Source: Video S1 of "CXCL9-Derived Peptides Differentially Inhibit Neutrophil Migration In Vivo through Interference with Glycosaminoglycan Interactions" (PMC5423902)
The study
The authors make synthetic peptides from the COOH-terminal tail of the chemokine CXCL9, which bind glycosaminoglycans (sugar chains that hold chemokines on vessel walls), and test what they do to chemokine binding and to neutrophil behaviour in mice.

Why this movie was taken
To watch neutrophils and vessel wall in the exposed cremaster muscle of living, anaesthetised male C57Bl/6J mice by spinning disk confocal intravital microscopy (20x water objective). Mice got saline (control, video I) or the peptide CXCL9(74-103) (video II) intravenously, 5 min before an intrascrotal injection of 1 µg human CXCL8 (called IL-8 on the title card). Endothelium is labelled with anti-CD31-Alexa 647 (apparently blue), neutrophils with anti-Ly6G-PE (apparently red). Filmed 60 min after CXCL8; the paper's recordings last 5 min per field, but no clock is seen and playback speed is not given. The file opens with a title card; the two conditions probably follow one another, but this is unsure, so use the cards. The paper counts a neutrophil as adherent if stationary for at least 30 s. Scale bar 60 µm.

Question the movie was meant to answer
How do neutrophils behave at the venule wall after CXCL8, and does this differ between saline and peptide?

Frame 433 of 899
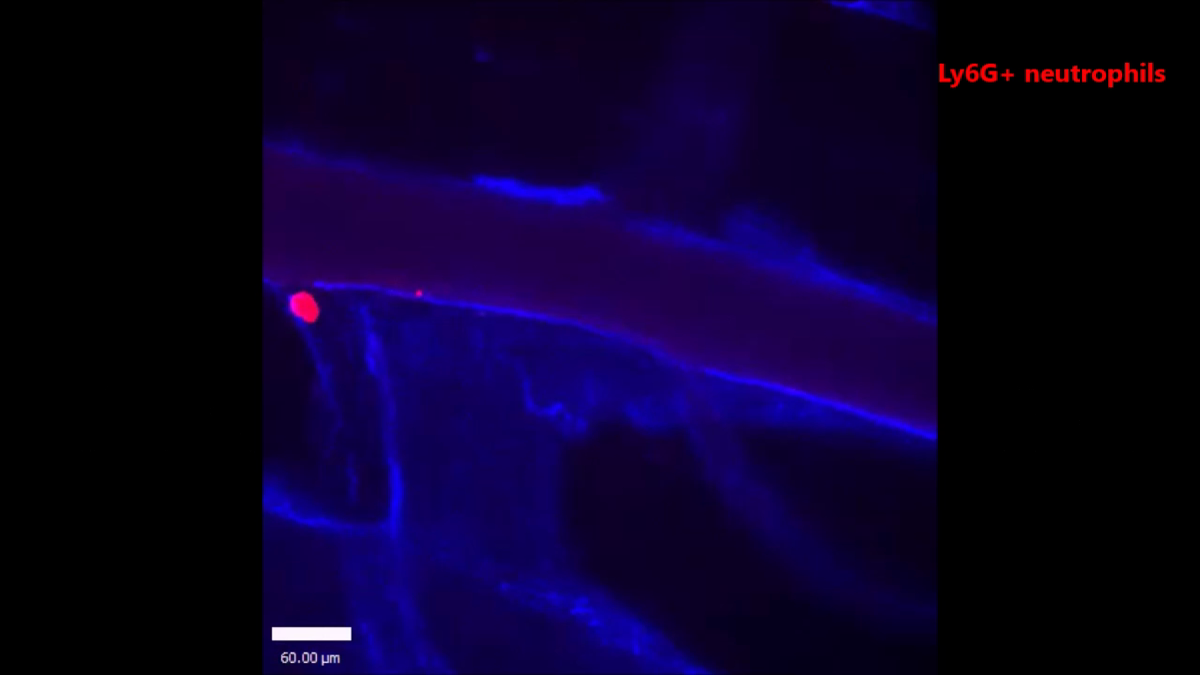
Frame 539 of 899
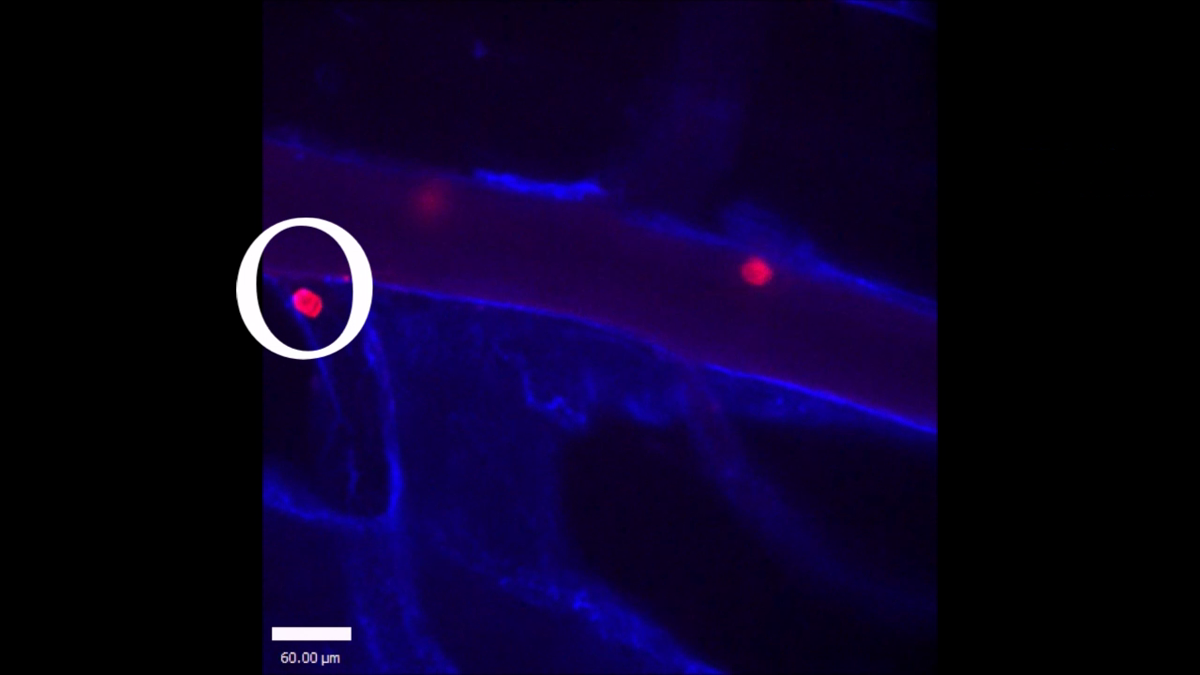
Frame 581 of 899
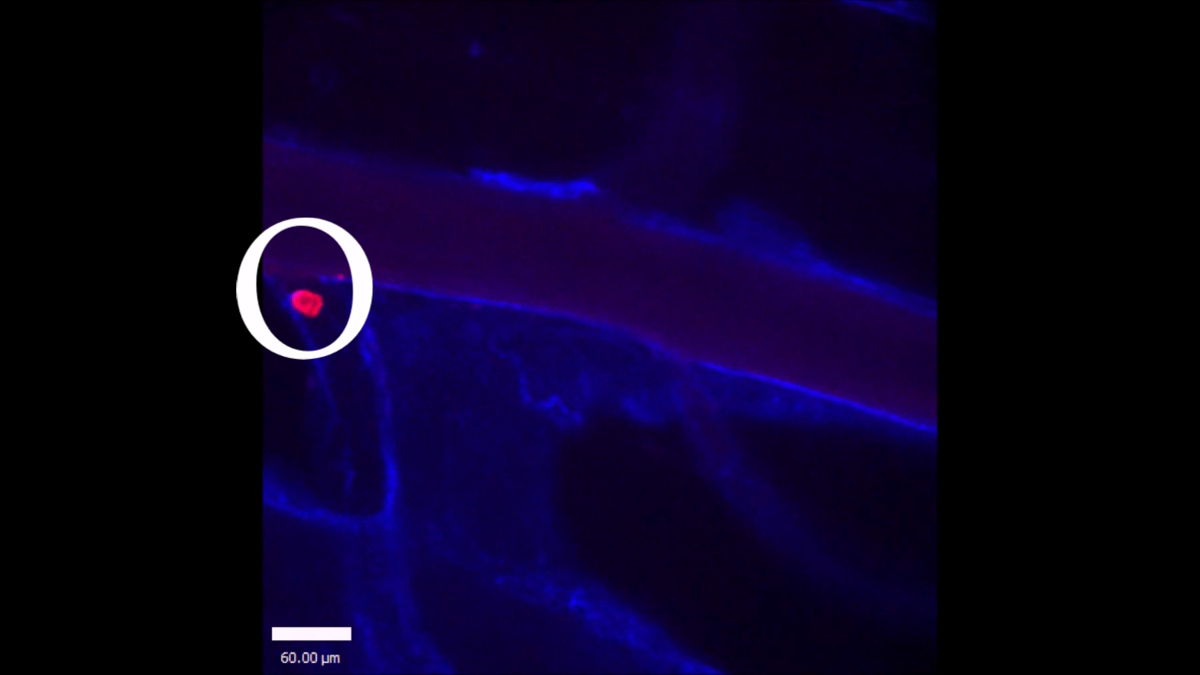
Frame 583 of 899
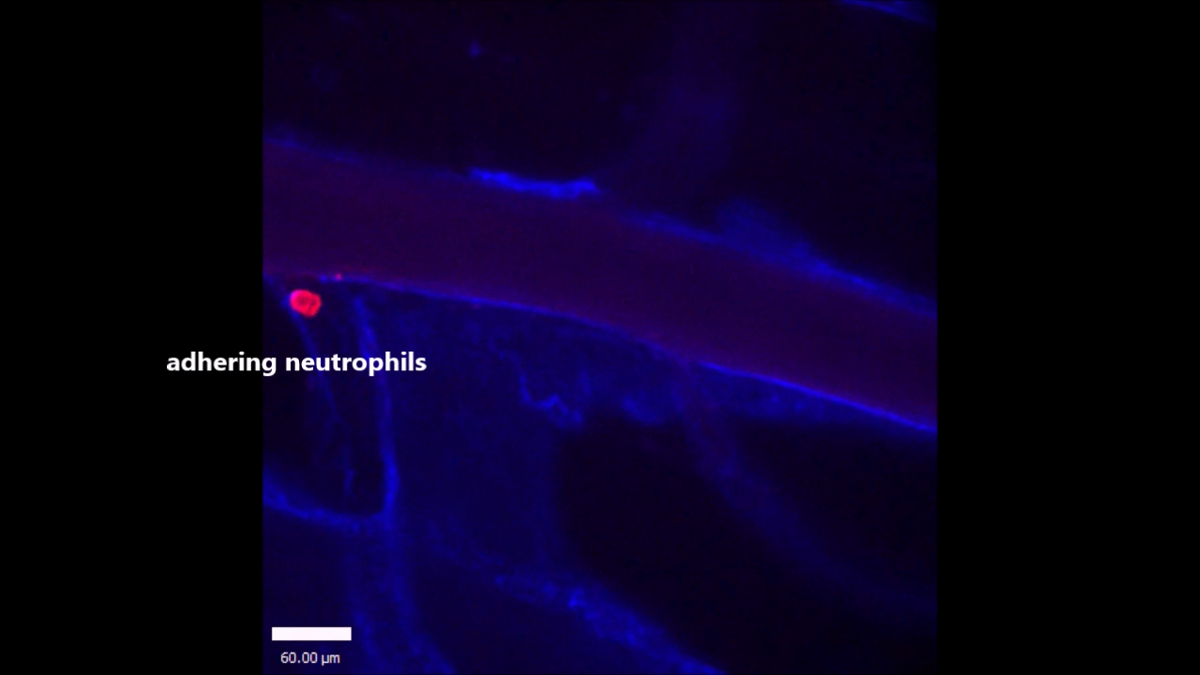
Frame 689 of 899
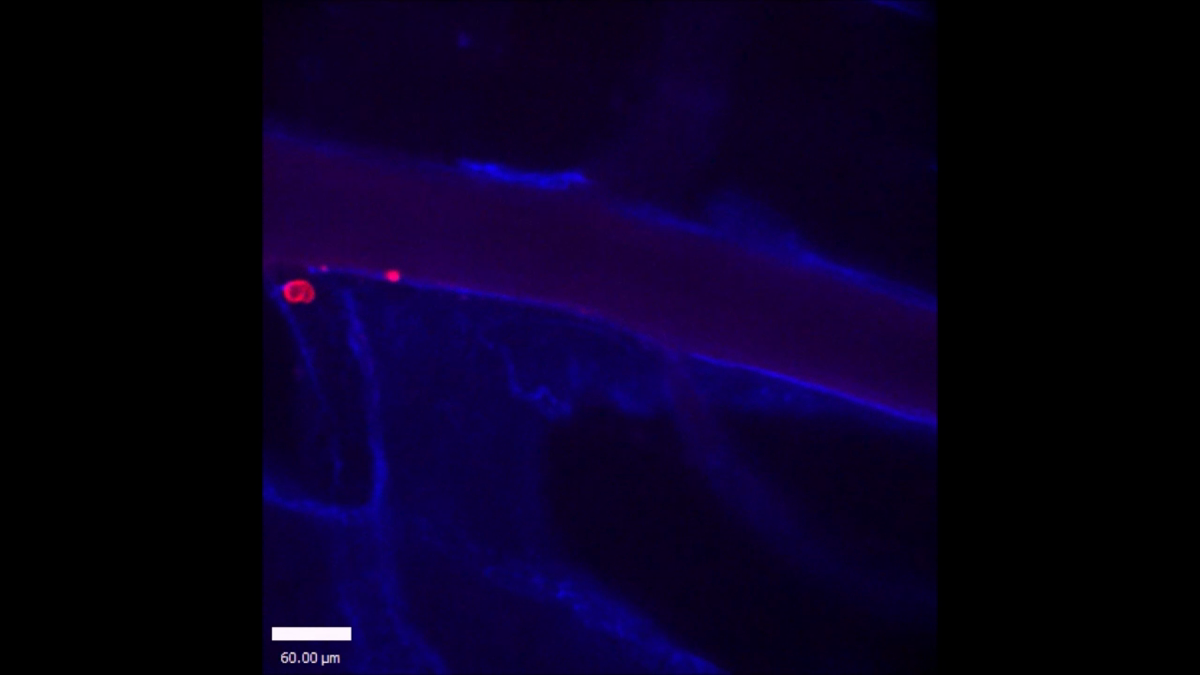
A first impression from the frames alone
The only 'adherent' body under peptide may not lie in the flowing main lumen: its branch lacks the plasma haze. Seen: diffuse Ly6G signal fills the main vessel but is not evident between the two CD31 lines below the held body, while the curved vessel joining farther upstream shows a faint haze at times (around frame 754). In late close-ups (about 793-897) a thin labelled wall line seems to run above the body, separating it from the main stream. Inference: the body may plug or shelter in an unperfused branch, or may already have left the lumen and be perivascular. Either would change how it counts: adhesion to the main venule wall would be zero, and the retained body would report plugging, low flow or exit. It could also explain how it creeps against the direction of passing cells without being swept away. Focus depth could hide haze in a thin branch.

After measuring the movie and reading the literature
One held neutrophil sits beside the main bloodstream
The one neutrophil body labelled as adhering in the peptide-treated mouse sits just outside the main vessel's flowing column, in a recess at what looks like a side-vessel mouth, but the movie cannot show whether it is in a branch, plugs it, or has left the blood.

Two tests that would settle this cannot be run on the movie: whether the branch carries flow, and on which side of the endothelium the body lies. Everything here concerns one body in one field of one peptide-treated mouse.

The body captioned as adhering is centred beyond the CD31 ridge of the main wall in every period, whereas 0 of 39 detections of passing bodies or particles are, even the 15 that hug that wall. It also creeps about 19 px in branch coordinates, against the passing cells. I put being outside the main flowing column, in this plane, at about 80%.

Plasma label gives the main lumen a red level near 25-27. In the middle and lower space between the two CD31 lines it is 9.5-10.8, with no plateau, while two blurred side vessels stand 4-8 levels above their flanks. The first reader's missing haze is therefore real there. Near the mouth it is less clean: 12.8 is slightly above both sides, perhaps from the body's own glow.

The check went against part of my first reading. A dark gap between body and plasma is found in 41 of 71 sampled frames, but in 0 of 18 before frame 540, when the brighter body lay at the plasma edge. A passing cell touched it around frames 485-489. That favours a mouth open to the main lumen. I now give luminal in a branch mouth 60%, perivascular or in the wall 25%, main-wall adhesion out of plane 15%.

Plugging is untested. The branch could have lacked flow beforehand, and the space may be interstitium between two capillaries, since the lines fork and break. Missing haze is not special: other CD31 structures nearby lack it.

Nothing ties the position to the peptide. In the single saline field the circled cluster also sits at a wall break, and one cell arrives from outside the wall line and stops there by frame 253. Cremaster work already separates luminal, sub-endothelial and emigrated neutrophils, so this is an example of a known scoring issue. One cell does not alter the paper's averaged counts.

Two documentation points are firmer. Figure 8B(iv) shows the same field and body labelled 3 ug CXCL8, while the movie says 1 ug. The Methods specify unbranched 25-40 um venules, but this field has side vessels and, by its bar, a 90 um vessel and 19-22 um cells. A bar wrong by about two-fold would explain both sizes; that is inference.

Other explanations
1. Perivascular or in-wall neutrophil (25%). For: late gap in 29 of 33 sampled frames after 660, position partly under the wall end, creep. Against: no crossing filmed, no early gap, contact with a passing cell, weak CD31 over the mouth. 2. Main-wall adhesion displaced by projection (15%). For: one optical plane, body at the plasma edge early. Against: 0 of 39 passing detections are centred below the wall. 3. Focus hides haze: weak, as blurred vessels show it and the lines are sharp; a faint upper signal is still possible. 4. Lymphatic or collapsed vessel: possible, other CD31 structures lack haze and no LYVE-1 label was used. 5. The body CAUSES lack of flow: untested, no before or after. 6. Drift or bleaching: drift corrected; body brightness fell 249 to 122, and less glare may be part of why the gap appears only later.

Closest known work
Nearest: PMC6303217 (passages opened): cremaster confocal with CD31 separating luminal adhesion, crossing and sub-endothelial crawling, including a stationary sub-endothelial cell. Same: the compartment must be resolved. Differs: 3D, TNF, no peptide, no side-branch mouth. Left as new: only that one published example cell lies beside the column. PMC5423902 (source, opened): same field, compartment not assigned. PMC3603207 (passages opened): CXCL1 in cremaster, adherent and emigrated cells counted separately. PMC7220926 (passages opened): neutrophils raise resistance in small branches, not at a venule mouth. PMC5347029 (passages opened): PECAM-labelled cremaster lymphatics, precedent for rival 4. PMC6699825 (passages opened): adherent and extravasated scored separately. PMC11710454 (search opening only): neutrophils stall brain capillaries.

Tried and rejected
A dark gap throughout: rejected by a check (0 of 18 early frames; the white annotation circle also touches some of frames about 539-581). Focus as sole cause of missing haze: unlikely. Image drift as cause of creep: rejected by registering on the branch; the earlier registration jumped in y from overlaid text. Missing haze unique to this branch: rejected. Peptide-specific location: not supported. The a check script stopped with an error after its last printed frame; some of its cluster limits include the circle, so only the rows given and the views are used. Seven searches returned no paper on this exact case, which is weak evidence.

